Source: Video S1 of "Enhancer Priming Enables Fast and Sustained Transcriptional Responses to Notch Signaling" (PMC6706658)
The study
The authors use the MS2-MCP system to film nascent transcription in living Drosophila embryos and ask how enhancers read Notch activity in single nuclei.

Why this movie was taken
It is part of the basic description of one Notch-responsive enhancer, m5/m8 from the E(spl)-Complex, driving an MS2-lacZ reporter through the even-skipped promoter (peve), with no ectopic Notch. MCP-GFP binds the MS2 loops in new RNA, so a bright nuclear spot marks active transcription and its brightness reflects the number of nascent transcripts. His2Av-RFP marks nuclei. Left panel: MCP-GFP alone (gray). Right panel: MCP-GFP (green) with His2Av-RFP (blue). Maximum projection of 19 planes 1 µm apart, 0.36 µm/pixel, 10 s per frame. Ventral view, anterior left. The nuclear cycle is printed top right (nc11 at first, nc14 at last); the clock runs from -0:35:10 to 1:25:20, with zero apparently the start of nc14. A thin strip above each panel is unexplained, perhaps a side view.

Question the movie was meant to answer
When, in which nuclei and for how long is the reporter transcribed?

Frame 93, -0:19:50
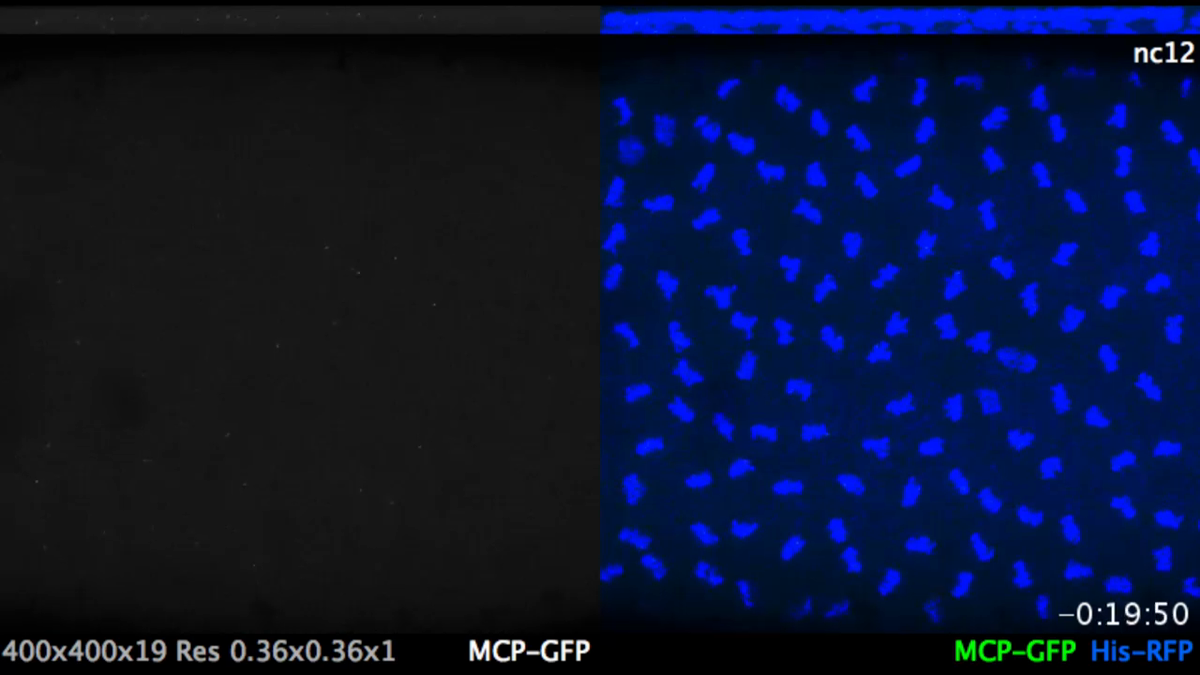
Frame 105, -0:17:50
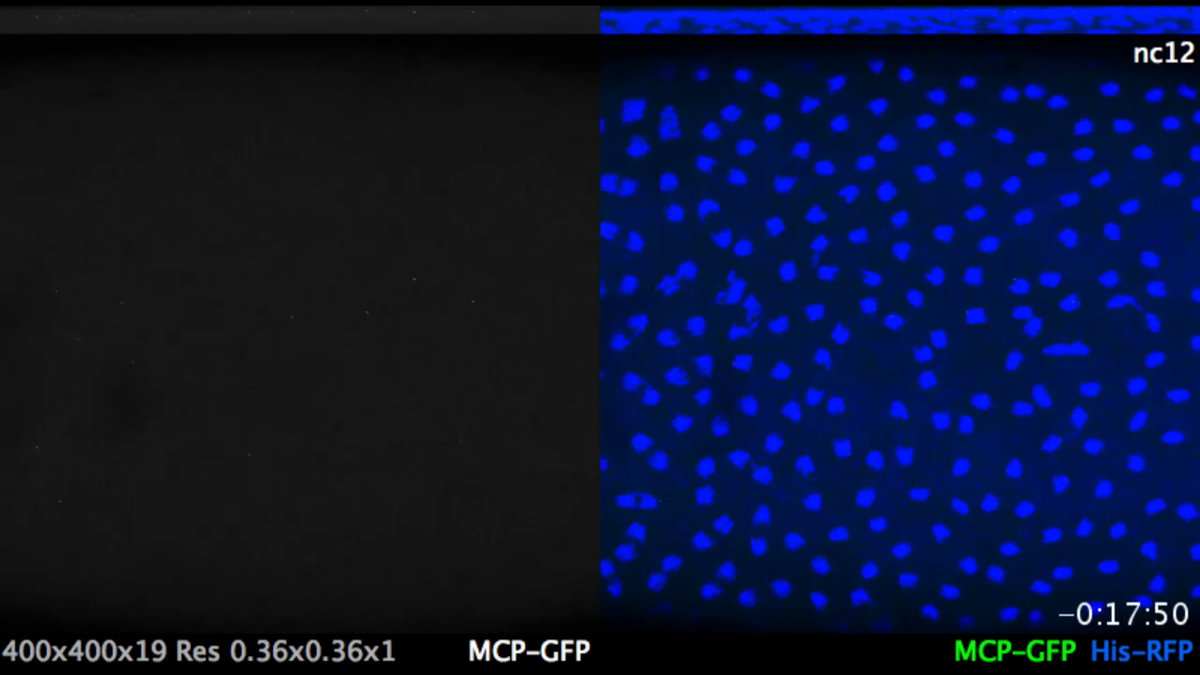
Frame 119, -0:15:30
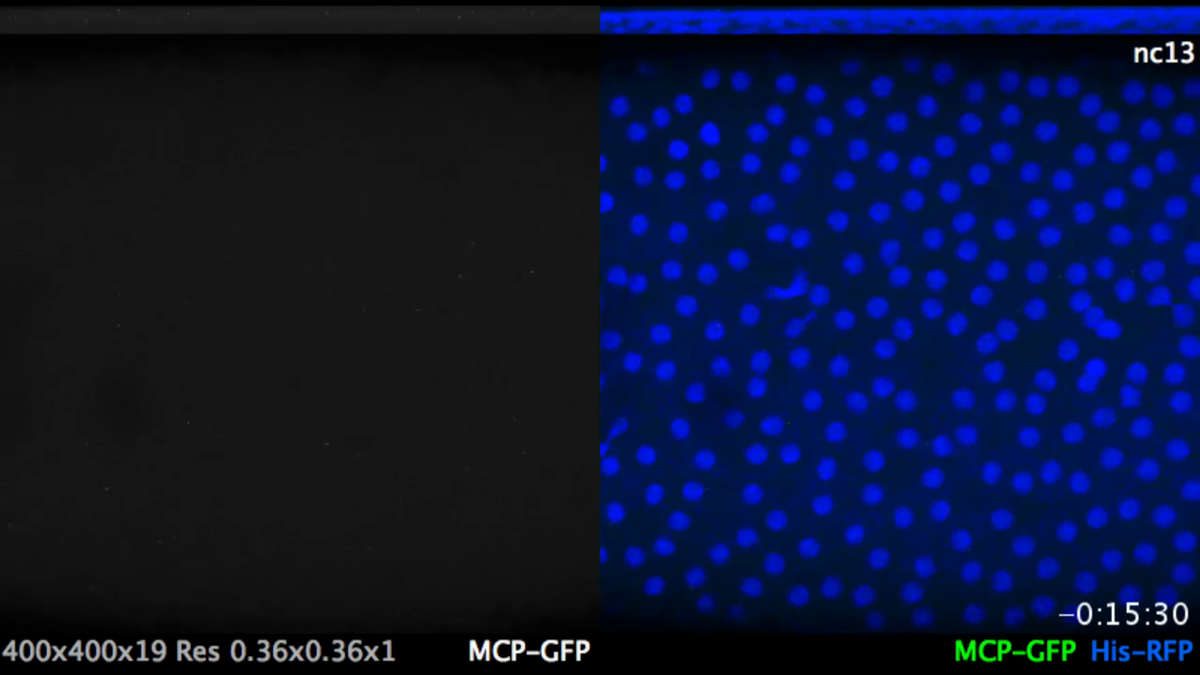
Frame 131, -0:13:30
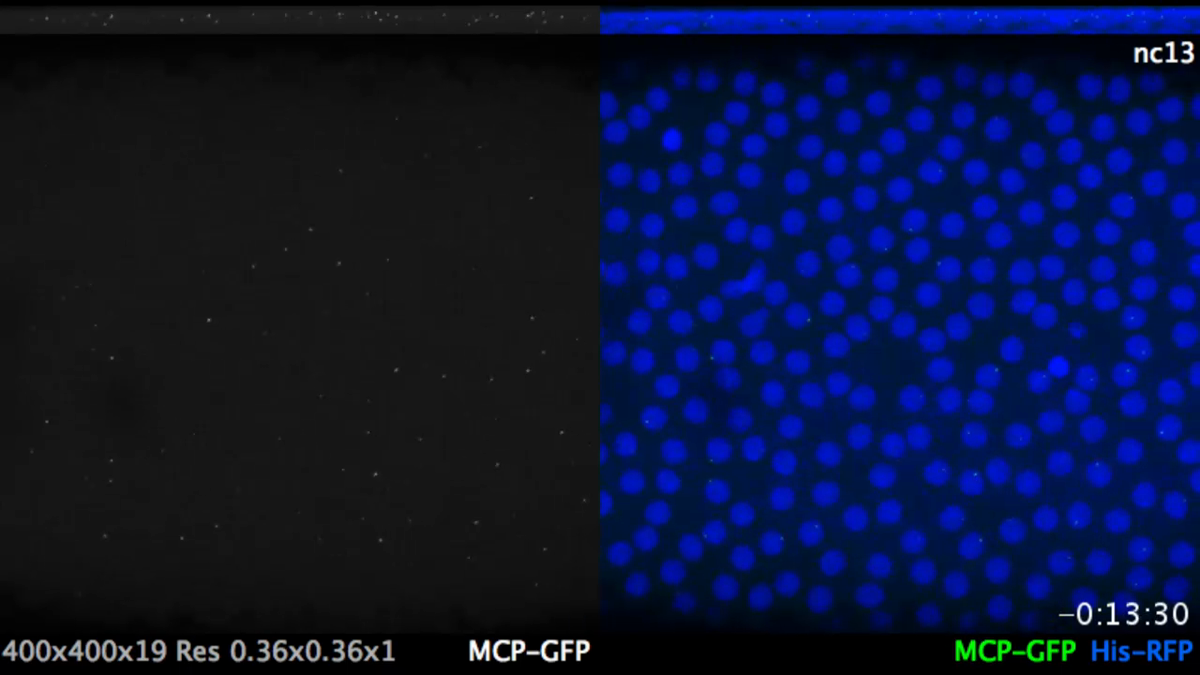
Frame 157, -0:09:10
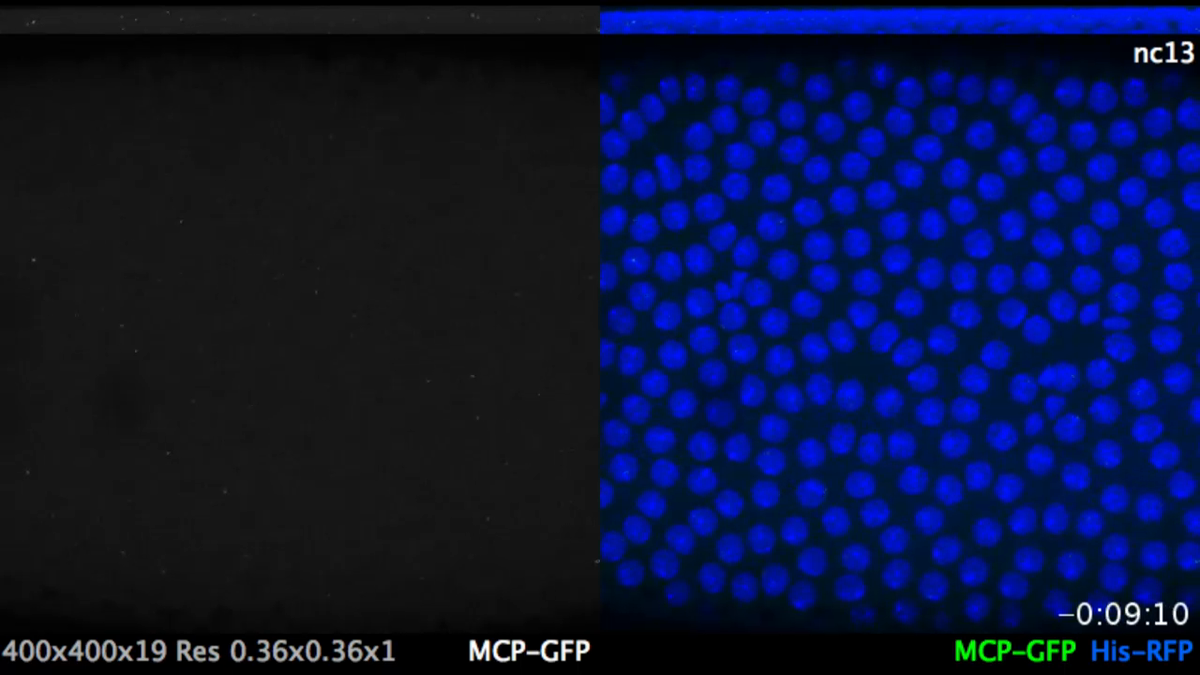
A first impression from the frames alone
The enhancer is active early, then falls silent for about half an hour of nc14 before the row appears. Seen: scattered spots reach about a quarter of nuclei in nc11, nearly half in nc12 and a third in nc13. In early nc14 only a few dots appear (about 0:01:30-0:04:10) and then vanish, with almost nothing until about 0:27:30. Longer interphases should allow more firing, so activity falls while available time rises. Established: Dorsal and Twist act ventrally, Snail accumulates in the presumptive mesoderm around this time, and Notch activity in the mesectoderm is expected only in nc14. Inference: a Notch-independent activator input may be followed by active shutdown, for example by Snail in the mesoderm, by Su(H) with co-repressors ('default repression'), or by nc14 chromatin or promoter changes. Snail alone would not easily explain silence in the future mesectoderm, which lacks it.

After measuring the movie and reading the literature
Early enhancer firing stops long before Notch starts
In one filmed fly embryo, a gene switch that later responds to Notch fires briefly across the belly side in the division cycles before Notch acts, goes almost dark for about 20-25 minutes, then turns on in a single row of cells; the authors' own movie legend already says this.

The test that would settle the cause is missing: no site mutant, enhancer-less reporter or repressor mutant was filmed in nc11-13. What follows is a confirmed observation with an untested mechanism, from one wild-type embryo.

The m5/m8 enhancer is known for lighting a single row of mesectoderm nuclei when Notch signals in nc14. The first reader saw that it also fires earlier over the broad ventral field and then goes quiet. The pixels agree: 23/109 nuclei fire in nc11, 65/115 in nc12, 121/213 in nc13, 22/390 early in nc14 and 4/383 in the quiet phase. Most spots lie in nuclei, background is steady, and the same detector later counts 30-40 spots in the rows.

Two corrections. Use does not fall from nc12 to nc13; it holds, then collapses. And the fall begins inside nc13, from 73/153 to 26/157, though this may be how any post-mitotic pulse ends. A caution too: 10-16 spots remain through two earlier mitoses, so some may not be nascent RNA.

Comparison movies narrow the cause without settling it. sim on the same promoter is about 7-14 times sparser in nc12/13, so the eve promoter is unlikely to be the main source, though embryos and settings differ. In the one m5/m8 embryo with ectopic NICD, the central mesoderm's share of detections falls from 326/663 in nc13 to 63/290, 6/247 and 2/934, while the flanks remain active. That fits a mesodermal repressor such as Snail, acting besides a general loss of early input. With NICD, m5/m8 has a small early nc14 bump, so it is not fully locked; but the bump is weak, sim waits to about 20 min, and another NICD movie is almost dark at 5-10 min. A partial lock therefore stays possible. A small bump in the Dorsal-site mutant also speaks against Dorsal as the only early activator. Su(H)/Hairless repression is open.

The basic finding is not new. The legend of this very video describes Notch-independent transcription in broad domains in nc10-13, a few cells in early nc14, and about 20 minutes of inactivity before the stripe. Figures 1E and 1G plot the quiet phase. The analysis then starts at 15 min, and a later paper calls the earlier part stochastic. sog_Distal shows a comparable rise to nc13 and fall in nc14. I did not view the picture of Fig S1G. Left as new are per-cycle counts and the nc13 timing, from one embryo. I score it low.

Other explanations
1. Partial nc14 chromatin or promoter lock. For: weak early response to NICD, sim delayed to about 20 min. Against: some early NICD response; other enhancers are active from the start of nc14. About 0.17.
2. Su(H)/Hairless default repression as main shutdown. For: the source proposes it poises primed enhancers; Su(H) represses sog_Distal nc10-14. Against: constant repression explains no timing; untested here. About 0.15.
3. Snail alone. For: mesodermal loss even with NICD, 6/247 then 2/934. Against: flanks and future mesectoderm are silent too in wild type. About 0.1.
4. Promoter background. Against: sim-peve far sparser; the decisive enhancer-less control is not available. About 0.05.
5. Some dots are not nascent RNA. For: 10-16 remain through two mitoses. Against: most lie in nuclei and the count rises and falls with interphase. About 0.02 as main cause.
6. Bleaching, focus or display: about 0.01.

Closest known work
- Nearest: PMC6706658, the source (opened). Same reporter, same movie, same finding stated in the legend. Left as new: only the per-cycle counts and the timing of the nc13 decline.
- PMC8543148 (opened): same enhancer; onset about 30-35 min, linked to membrane growth; says competent in early nc14. Does not treat the earlier pulse in the passages read.
- PMC9183233 (opened): same reporter; leaves out the first 15 min 'to avoid early stochastic activity' and discards nuclei active before nc14.
- PMC6927530 (opened): sog_Distal; active nuclei rise nc10-13 and fall through nc14, with Su(H) and Runt repression. Different enhancer, slower fall.
- PMC11545809 (opened): Su(H) and sogD bursting nc12-14. Different enhancer.
- PMC12402238 (abstract only): Snail repression of snail filmed live. Different target.

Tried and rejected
- Bleaching, focus or threshold as cause of silence: rejected.
- Falling use from nc12 to nc13: not supported as a fraction of nuclei, 65/115 and 121/213.
- 'Spots are lost at each mitosis', in my first draft: wrong for the nc11-12 and nc12-13 divisions; withdrawn.
- 'The enhancer is not locked in nc14', in my first draft: narrowed to 'not fully locked'.
- Low thresholds in comparison movies: compression noise, up to about 200 false peaks; used >10.
- Dorsal/Twist dependence from Fig 6A: it plots only nc14 mesectoderm, and the Dorsal mutant bump goes against a simple reading.
- Literature search for this pulse in m5/m8 outside the Bray group: none found.

